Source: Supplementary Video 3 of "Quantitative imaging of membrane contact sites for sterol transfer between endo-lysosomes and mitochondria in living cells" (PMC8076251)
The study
The authors use live-cell fluorescence imaging and automated image analysis to examine where endo-lysosomes and mitochondria lie relative to each other in human skin fibroblasts, and how both behave over time. The wider interest is how cholesterol reaches mitochondria, and the role of NPC2, a small sterol-binding protein found inside late endosomes and lysosomes.

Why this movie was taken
It is one of a set of small zoomed regions cropped from time-lapse recordings of living cells. The cells are fibroblasts from a patient lacking functional NPC2, given purified bovine NPC2 tagged with Alexa546 (100 nM, 72 h), which marks endo-lysosomes containing the protein (red). Mitochondria are stained with MitoTracker Green (green). Overlap of the two colours appears yellow or orange. Single panel, spinning disk confocal microscope, 37 °C and 5% CO2, one image per second for 3 min (180 frames). No clock or scale bar is visible in the supplied frames, and the scale of this crop is not stated.

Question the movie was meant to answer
How do the mitochondria and the NPC2-containing endo-lysosomes behave over about three minutes, in shape, position and relation to each other?

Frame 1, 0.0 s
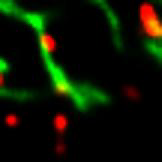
These fibroblasts lack working NPC2, the small carrier that lifts cholesterol released by LDL breakdown from the lysosomal lumen and hands it to NPC1 or membranes for export. Without it, sterol builds up in endo-lysosomes. Here the cell has taken up labelled NPC2 by endocytosis for three days, so the signal marks the organelles that received it, not cholesterol itself. Mitochondria, stained with MitoTracker, need some cholesterol, and close apposition to endo-lysosomes is one proposed route, alongside transfer via the ER. Both organelles are known to ride microtubules, and mitochondria also divide and fuse, so the question is whether their associations last.

At the start, the mitochondria are elongated tubules rather than fragments; the central one bends, varies in thickness and ends in a fork, which could be a true branch or two overlapping tubules. One NPC2-filled endo-lysosome sits against its flank with only its near edge overlapping, and a dimmer one overlaps the tubule farther along, short of the fork. A larger, elongated endo-lysosome or cluster also overlaps mitochondrial signal, while several others lie free in the cytoplasm, the faint ones probably out of focus or carrying less NPC2. Overlap at this resolution shows proximity, not membrane contact, and a single frame cannot show whether it persists.

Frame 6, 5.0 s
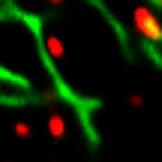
The central mitochondrion is being stretched and remodelled within seconds: its lower end lengthens in steps, mainly in the first second and again after 3 s, while a thick stretch above the fork briefly bulges and then thins out. This fits motors pulling the tip along a microtubule, though growth by tip pulling and sliding of the whole tubule are hard to separate here. The side arm now joins the stem in a continuous Y, favouring a true branch over crossing tubules. A second mitochondrion pushes in from the neighbouring cytoplasm after 2 s.

Two of the initial associations prove brief. The flanking endo-lysosome loses its overlap by 2 s but stays close alongside, and the dimmer one separates as the tubule shifts away, leaving a faint spot beside it. The large endo-lysosome or cluster keeps its overlap throughout. One free endo-lysosome jumps between 1 and 2 s and then partly reverses, as bidirectional motor transport would produce. The faint spot below its neighbour disappears, through fusion or loss of focus.

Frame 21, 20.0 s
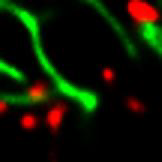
The central mitochondrion now reverses its earlier lengthening. Its lower branch shortens and thickens stepwise from about 7 s, the side arm fades into the stem around 15 s, and by 20 s the fork is a single blunt tip. The branch material drawing into one bulge supports a true branch and suggests lost motor pull or anchorage, with membrane tension recoiling the tubule; some tilting out of focus could add to the loss. No fragment separates, so there is no sign of fission. Nearby, the tip of the upper neighbouring mitochondrion bends onto the tubule below at 6–8 s and lets go by 10 s, a brief touch.

The flanking endo-lysosome re-contacts the stem at 6–9 s and again at 11–12 s, when it stretches along it, so its earlier separation was not final. It is gone at 13 s, just before a smaller one appears in open cytoplasm; whether they are the same is unclear. The dim endo-lysosome brightens, probably entering focus, stays by the lower neighbouring mitochondrion's tip from about 10 s, and is repeatedly joined to the endo-lysosome below by a faint NPC2-positive link. The large one loses most of its overlap only after 19 s, remaining adjacent. Associations thus last from seconds to more than ten.

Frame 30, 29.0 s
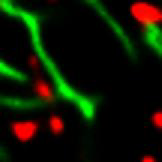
The endo-lysosome that had stayed at the lower neighbouring mitochondrion's tip since about 10 s keeps its overlap through 25 s, then loses it by 26 s. Its faint NPC2-positive link changes partner: at 21–23 s it reaches the endo-lysosome below, and at 25 s a different one alongside. At 26 s an elongated body with a tail lies below the tip. The links could be tubules, brief "kisses" between endo-lysosomes or fast motion smeared within one exposure. An endo-lysosome lies above the tip again by 27 s, but whether it is the same one is uncertain.

Another small endo-lysosome appears against the central stem at 26 s and moves down beside it, probably on a microtubule running alongside, and by 28–29 s lies in line with the one above the tip. The lower endo-lysosome becomes a larger, three-cornered body between 27 and 28 s, suggesting clustering or fusion.

The central mitochondrion straightens, and its blunt tip extends again as a faint side projection returns, consistent with renewed pulling. The large endo-lysosome stays against its mitochondrion's end with only marginal overlap, so this pairing outlasts the smaller ones.

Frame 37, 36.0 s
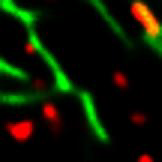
The central mitochondrion is pulled out again: its blunt tip lengthens steadily until about 34 s while the side projection fades, so the fork becomes one long lower branch. From 34 s the tubule pinches to a faint neck between this branch and a swollen stem, and by 36 s the neck has lost about half of its mitochondrial signal. Tension from a motor-pulled tip could thin it this way, as could a fission site marked by ER and Drp1, which are unlabelled here.

An endo-lysosome overlaps the edge of the tubule at 33 s, right beside where the neck forms a second later, and a dim streak leaves on the opposite side at 34 s, so one organelle probably crossed there. In HeLa cells lysosomes were present at over half of mitochondrial divisions, usually after the ER (PMC8429648). Here the coincidence is suggestive, but a passing organelle would look the same. Another endo-lysosome meets the upper stem at 35 s.

The large endo-lysosome has almost no overlap until 34 s, then lies along its mitochondrion, overlapping over most of its length by 36 s: this pairing loosens and re-forms. A neighbouring mitochondrion's tip briefly meets the tubule below at 32 s, without lasting fusion. The three-cornered endo-lysosome repeatedly rounds and sharpens, favouring a shifting cluster over the fusion suggested earlier.

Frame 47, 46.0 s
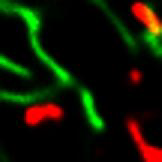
The neck of the central mitochondrion keeps thinning while its two sides stay bright: its signal falls to about a tenth of that of the lower branch by 43–45 s, then partly returns at 46 s. A thread of matrix is therefore probably still intact, and fission is approaching rather than complete. The stem swelling thins, a bulge forms higher up at 42–44 s and then smooths out, and the lower branch shortens. The neighbouring tubule's dim end approaches the stem, possibly tethering.

The lower endo-lysosomes now interact directly. The three-cornered body touches its neighbour with a corner at 40 s and points toward it again at 43 s; at 44 s the neighbour is much larger and only a small body remains behind, and by 45 s they form one two-lobed structure. Most of the NPC2-positive material evidently moved across within about a second, supporting a cluster that splits and regroups. Whether membranes fused or merely docked is unresolved. The enlarged body overlaps the adjacent mitochondrion's tip only at 44 s.

Between 45 and 46 s a large endo-lysosome or cluster sends out a long, tapering extension, probably a membrane tubule drawn along a microtubule, although a separate elongated endo-lysosome could be overlapping it. The endo-lysosome on the upper stem leaves at about 38 s; the large pairing persists with less overlap.

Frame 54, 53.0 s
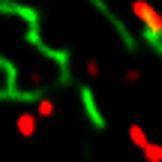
The two-lobed endo-lysosome comes apart again: its lobes stay linked by a thinning NPC2-positive bridge until about 50 s and are separate by 51 s, which favours docking or brief fusion over stable merging. A dim endo-lysosome then passes a mitochondrial junction at 50–51 s and at 52 s appears as a streak reaching the larger lobe, so it probably docks or fuses there. The tapering extension reported earlier is a detached, elongated body by 47 s that later touches its neighbour again, weakening the tubule reading unless it pinched off.

The neighbouring mitochondrion's tip swings down by 50 s and stays joined to the tubule below in a T. That could be fusion, but matrix mixing is not tested. The central stem kinks sharply from 51 s while its lower branch barely moves, suggesting uneven motor pulling against anchored points. Signal across the neck is now almost gone, so fission is more likely but unproven. What is probably one endo-lysosome runs up the lower branch at 47–51 s, then leaves; the large pairing persists.

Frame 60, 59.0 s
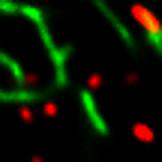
The lower endo-lysosomes change partners again. The large one is met by another large body entering from outside the region at 56 s; by 57 s a single large body is retreating with a narrow NPC2-positive arm trailing toward the smaller neighbour. At 58 s the large body has moved off, and a small remnant joins that neighbour, only to part from it by 59 s. This suggests motors pulled a docked cluster apart or drew out and severed a tubule; cargo exchange is possible but untested. The distant linked pair also separates by 55 s.

The stem's kink relaxes gradually, then straightens at 59 s as its side projection re-extends. Meanwhile the lower branch lengthens slightly and does not follow the stem, strengthening the case for fission, though a very thin link could remain. The neighbouring tip slides along the tubule below and their junction fades by 59 s, weakening the fusion reading. An endo-lysosome reaches the lower branch's upper end; the large pairing persists.

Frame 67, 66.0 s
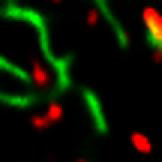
The two parts of the central mitochondrion remain separate, while the stem may be gaining another partner. From 62 s the lower neighbouring tubule's dim end forms a faint, continuous arc into the stem's base, strengthening the earlier hint of tethering. Fusion is possible, but close apposition would look the same without a matrix-mixing test. Between the base and the lower branch there is only a flickering trace, about a tenth as bright as the branch; blur from the two ends could supply it, so it does not argue strongly against fission, though a very thin neck cannot be excluded. The stem bends into an S, and the upper neighbouring tip straightens off the tubule below by 63 s, making their T a passing contact of about 14 s.

A dim endo-lysosome travels steadily to the distant tubule's tip and stays there from 63 to 66 s, probably carried along a microtubule. The one on the lower branch fades by 62 s; another, perhaps the same, then appears beside the side projection. The lower pair touches, parts and is bridged again at 66 s, fitting repeated docking. The large pairing persists, with broad overlap.

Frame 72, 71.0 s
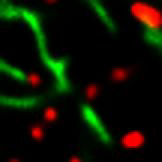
The lower part of the central mitochondrion now behaves as an independent organelle. Its upper end draws away from the stem first, bending the body by 68 s, then its far end advances and it straightens at 69 s. The stem does not follow and the gap widens with little signal left, so fission again looks likely, though a very thin link cannot be excluded. The faint arc from the neighbouring tubule to the stem's base also weakens, consistent with tethering rather than stable fusion.

The lower endo-lysosomes dock tightly by 68 s, swell into one large body with two faint NPC2-positive arms at 69 s, and separate at 70 s. A third endo-lysosome probably joined and left within a second; the arms could be membrane tubules or motion smear. One arm reaches the detached mitochondrion, and an endo-lysosome sits just beyond that end at 71 s, possibly material left behind.

Another endo-lysosome settles against the neighbouring mitochondrion's tip by 70–71 s. The large pairing persists, but its overlap shrinks as the endo-lysosome turns.

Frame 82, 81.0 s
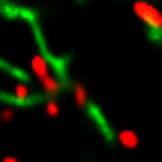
Endo-lysosomes now converge on the base of the central stem, where several mitochondrial ends meet. Two free ones form a single curved body at 73 s and are separate again by 74 s, a brief docking or close pass. One, probably from this pair, reaches the base by 78 s, overlaps it at 79 s, and by 81 s an elongated endo-lysosome lies in the gap to the detached mitochondrion, as if moving along a track between them. A larger one travels down beside the stem, touches it at 78 s and by 81 s reaches the base with a narrow NPC2-positive arm, either a drawn-out tubule or a second organelle docked in line.

The neighbouring tubule's arc to the stem base weakens at 74–76 s but is continuous again at 79 s, so this association recurs; tethering still fits as well as fusion. Another endo-lysosome overlaps that tubule from 79 s. The detached mitochondrion bends, then straightens, while a large endo-lysosome touches its far end at 76 s and then stays close. The distant tubule withdraws; the large pairing persists.

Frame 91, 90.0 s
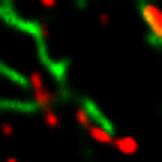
Endo-lysosomes now link up along the detached mitochondrion. The one in the gap slides gradually to its upper end by 86–88 s and lies along its flank at 90 s. At 89 s another reaches the far end, overlapping it, and by 90 s an elongated endo-lysosome lies beside the lower half, with thin NPC2-positive bridges toward both neighbours. It probably arrived along a shared microtubule, although a tubule extended from the large endo-lysosome could look similar.

At the stem base, the large body with an arm loses its upper lobe within a second, leaving a brief streak, so it was probably two docked endo-lysosomes or a short-lived tubule. The remaining pair repeatedly links and separates. Another endo-lysosome contacts the stem at 85–86 s, and one beside it at 88 s probably joins the base cluster by 90 s.

The neighbouring tubule looks blunt near that cluster, and its faint arc to the stem fluctuates and is dimmest at 90 s, which suits an unsteady tether better than stable fusion. Only a trace of signal spans toward the detached mitochondrion, so the two parts still behave as separate. The large pairing persists with broader overlap.

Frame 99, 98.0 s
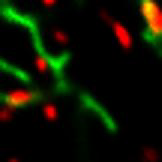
The endo-lysosome chain along the detached mitochondrion breaks up as its members are carried away in different directions. A large one, probably the elongated body from the lower flank, leaves by 91 s, joins the stem-base cluster at 92 s, pulls free of the lower endo-lysosome by 94 s and is probably the one on the upper neighbouring tubule at 95 s. This looks like a motor-driven run with a brief stop at a track junction. The large endo-lysosome at the far end touches that mitochondrion at 94 s, extends a projection at 95 s and leaves as a smaller body separates at 96 s, perhaps endo-lysosomal fission or undocking; a similar elongated body runs toward the large pairing at 97–98 s.

The dim linked pair left at the base also parts: by 97 s one endo-lysosome sits on the stem and another on the lower neighbouring tubule, sliding along it with overlap at 98 s.

The stem's side projection and lower arm lengthen, while the detached mitochondrion stretches back toward them, narrowing the gap without clearly bridging it. The faint arc to the lower neighbouring tubule brightens again at 93–95 s, in keeping with a recurrent contact. The large pairing persists.

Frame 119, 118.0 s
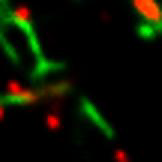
The stem of the central mitochondrion lets go of its old base and swaps partners. Its lower arm, clear to 103 s, fades by 105 s, and the stem draws up into a blunt, upturned end while dim mitochondrial material stays where the base had been. From about 106 s this faint strand runs on from the lower neighbouring tubule, so the stem may have shed a piece that the tubule kept, though a dim extension of that tubule would look alike. At 106 s an endo-lysosome is drawn into a streak across this place, from the stem to the lowest endo-lysosome. NPC2 signal then lies on the strand at 107 s and 112–118 s, but the fading began first, so nothing shows that it caused a break.

The upper neighbouring tubule next curves in and is continuous with the stem from about 111 to 117 s. By 118 s it has withdrawn, leaving the stem a short stub. This could be a tether, or a brief fusion pulled apart. The detached mitochondrion bends, straightens and thins midway at 103–104 s without dividing. It does not follow the stem, which favours completed fission.

Endo-lysosomes around the junction link into a chain at 109–111 s; the lowest link has gone by 112 s, while one member keeps contact with the lower tubule. The one on the stem returns faintly after the streak and is gone by 111 s. In the large pairing, the mitochondrial end rounds up while contact persists.

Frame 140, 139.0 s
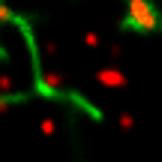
The stem of the central mitochondrion now reaches its former lower half again. First its base sends an arm to the lower neighbouring tubule, continuous with it at 124–125 s but withdrawn to a stub at 126 s, another brief tether or transient fusion. The arm returns at 129 s, and by 130–131 s the Y-shaped base is drawn into one long arm, probably by motors, ending on the lower tubule. The gap to the detached mitochondrion, dark since about 53 s, then fills: its signal rises from about a tenth of the lower half's brightness at 131 s to between a fifth and a third by 135–139 s, and the bridge is continuous at 135 s. Meanwhile the lower half's far end retreats toward the stem. This fits re-fusion after fission, with the lower tubule meeting the same junction, but tight tethering would look alike.

An endo-lysosome leaves the cluster on the lower tubule, overlaps the stem's bend at 135–136 s as the bridge appears, and lies just beside it at 139 s, so it could mark the junction or merely be passing. The rest of the cluster splits by 136 s and moves off. A small endo-lysosome stays close to the lower half's far end until about 133 s, overlapping it at 127 s. A large elongated one enters by 132 s, becomes compact and lengthens again without touching mitochondria. The large pairing persists with broad overlap.

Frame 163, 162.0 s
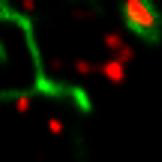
The stem of the central mitochondrion stays joined to its former lower half throughout this interval, so this reconnection outlasts the earlier brief contacts. The link survives as the stem straightens and re-bends near its top, and as the lower half shortens, thickens and turns downward, mostly after 159 s. That strengthens the case for re-fusion, though a stable tether or never-cut neck would look alike. The lower neighbouring tubule also meets the stem base from the start, but its connection stays faint and uneven.

The endo-lysosome at the bend stays beside it until about 150 s. At 147 s a second one reaches the stem from the other side, and at 148 s a large curved body lies at the bend; by 150–151 s most of its NPC2 has moved off again, so it probably crossed the stem and docked or fused only briefly. By 154 s a dim elongated body lies farther along the bridge, and at 162 s one is moving clear toward the large endo-lysosome; if this is the same one, it was not needed to hold the junction. The large endo-lysosome stays nearby while reshaping and repeatedly forming faint NPC2-positive links with smaller neighbours, consistent with transient docking or tubules. One neighbour reaches toward the large pairing's mitochondrion at 158 s, then withdraws; that pairing persists.

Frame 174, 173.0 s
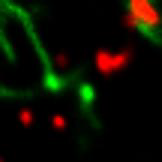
The mitochondrial reconnection is weakening, so the case for stable re-fusion I made earlier is less secure. The bridge between stem and lower half is strong at 164–165 s, then dims, mostly after 168 s; by 173 s the stem base sends only a faint arm that passes above the lower half. Meanwhile the lower half gathers into a bright bead and, from 167 s, draws out a thin tail on its far side, suggesting that motors pull it away while most of its matrix stays in the bead. A very faint mitochondrial strand had already lain below it, so the tail may follow an existing track, or the tubule may be tilting out of focus. Renewed fission, a failing tether or a thin link leaving focus would all fit. The lower neighbouring tubule also withdraws from the stem by 173 s, and the endo-lysosome at its edge separates.

The large endo-lysosome takes in its dim neighbour between 164 and 168 s, by fusion or tight docking, then becomes two-lobed by 173 s as its other arm fills with NPC2. Another small one travels to the large pairing and docks there from 165 s, while that pairing persists.

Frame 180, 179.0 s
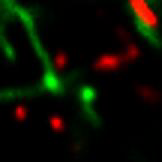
The large free endo-lysosome appears to be dispersing the material it had gathered. Its two lobes compact into one body by 174–175 s. From 176 s it links through a faint NPC2-positive bridge to the small endo-lysosome that left the large pairing after 174 s, ending a docking of about ten seconds. At 178 s a lobe extends from its other side, and by 179 s the main body is smaller and dimmer, with a dim body farther out. Motors probably pulled this material away, by fission or undocking, though focus loss could add to the dimming.

The stem's faint arm still does not visibly join the rounded lower half, whose tail shortens and re-extends, so renewed separation remains likely but unproven. The lower neighbouring tubule returns to the stem base by 178–179 s, another recurrent contact. The large pairing persists to the end, whereas the smaller endo-lysosomes mostly made brief, repeated contacts, and overlap alone cannot show cholesterol transfer.

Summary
Endo-lysosomes and mitochondria share the fibroblast cytoplasm, and each is remodelled within seconds, probably by microtubule motors, tethers, fission and fusion. The NPC2 signal follows the endocytosed protein in these organelles, not cholesterol. The central mitochondrion begins forked (0 s), shortens to a blunt tip (20 s), then extends a long lower branch joined by a neck that thins from 34 s, just after an endo-lysosome touches that place (33 s). The neck is almost dark from about 53 s and the branch moves independently by 66–71 s; the authors describe this clip as fission of one mitochondrion into two. The stem then retreats from its old base (104–106 s), briefly meets the upper neighbouring tubule (111–117 s), and rejoins or tightly tethers to the lower half from 132–135 s. That bridge dims after 168 s, and the lower half ends as a bead with a tail. Small endo-lysosomes travel, pause at mitochondria for seconds to tens of seconds, and link to one another or separate, notably at 44–59 s, 88–98 s and 164–179 s. One large endo-lysosome, or cluster, stays beside its mitochondrion from 0 to 179 s, though their overlap and shapes change.

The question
The movie partly answers it. Both organelles change shape and position within seconds. Most small endo-lysosomes make brief, sometimes repeated contacts: the one flanking the central stem overlaps it at 0–1, 6–9 and 11–12 s and is gone by 13 s, and another stays at 35–37 s only. The large pairing instead persists, with almost no overlap at 20–34 s, about three quarters at 36 s, nearly complete overlap around 120 s and a fifth at 71 and 177 s. Mitochondrial division, reconnection and weakening are clearest at 34–53, 131–135 and 168–179 s. Endo-lysosome identities are uncertain after crossings or focus loss, mitochondrial signal declines overall so late faint links are harder to judge, and overlap shows neither membrane contact nor sterol transfer. One small region cannot establish typical contact times or an effect of NPC2.

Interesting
First, endo-lysosomes form thin NPC2-positive bridges and then separate (46–51 s, 176–179 s). Late endosomes and lysosomes are known to make transient "kissing" fusions (PMC5026700), which could spread NPC2 between organelles. The bridges are fairly clear; exchange is a guess, since motion smear or docking could look similar. Photoactivating cargo in one endo-lysosome, with faster imaging, would test it.

Second, the central mitochondrion divides and apparently rejoins in about the same region after roughly 80 s, then loses its link again. Fission followed by fusion was the commonest paired sequence in HeLa cells and mouse fibroblasts (PMC3359327). I have fairly high confidence in the separation and moderate confidence in a real reconnection; in the study's companion fusion clip another neck also dims strongly and recovers, so a dim neck alone does not prove a cut. Photoactivated matrix GFP would distinguish these.

Third, an endo-lysosome touches the tubule beside the future neck one second before it thins (33–34 s). Lysosomes were present at over half of the divisions scored in HeLa cells, mostly after the ER (PMC8429648), so it could belong to the fission site; one event may be chance. Counting such contacts at many necks and at random tubule positions, with Drp1 and ER markers, would test it.

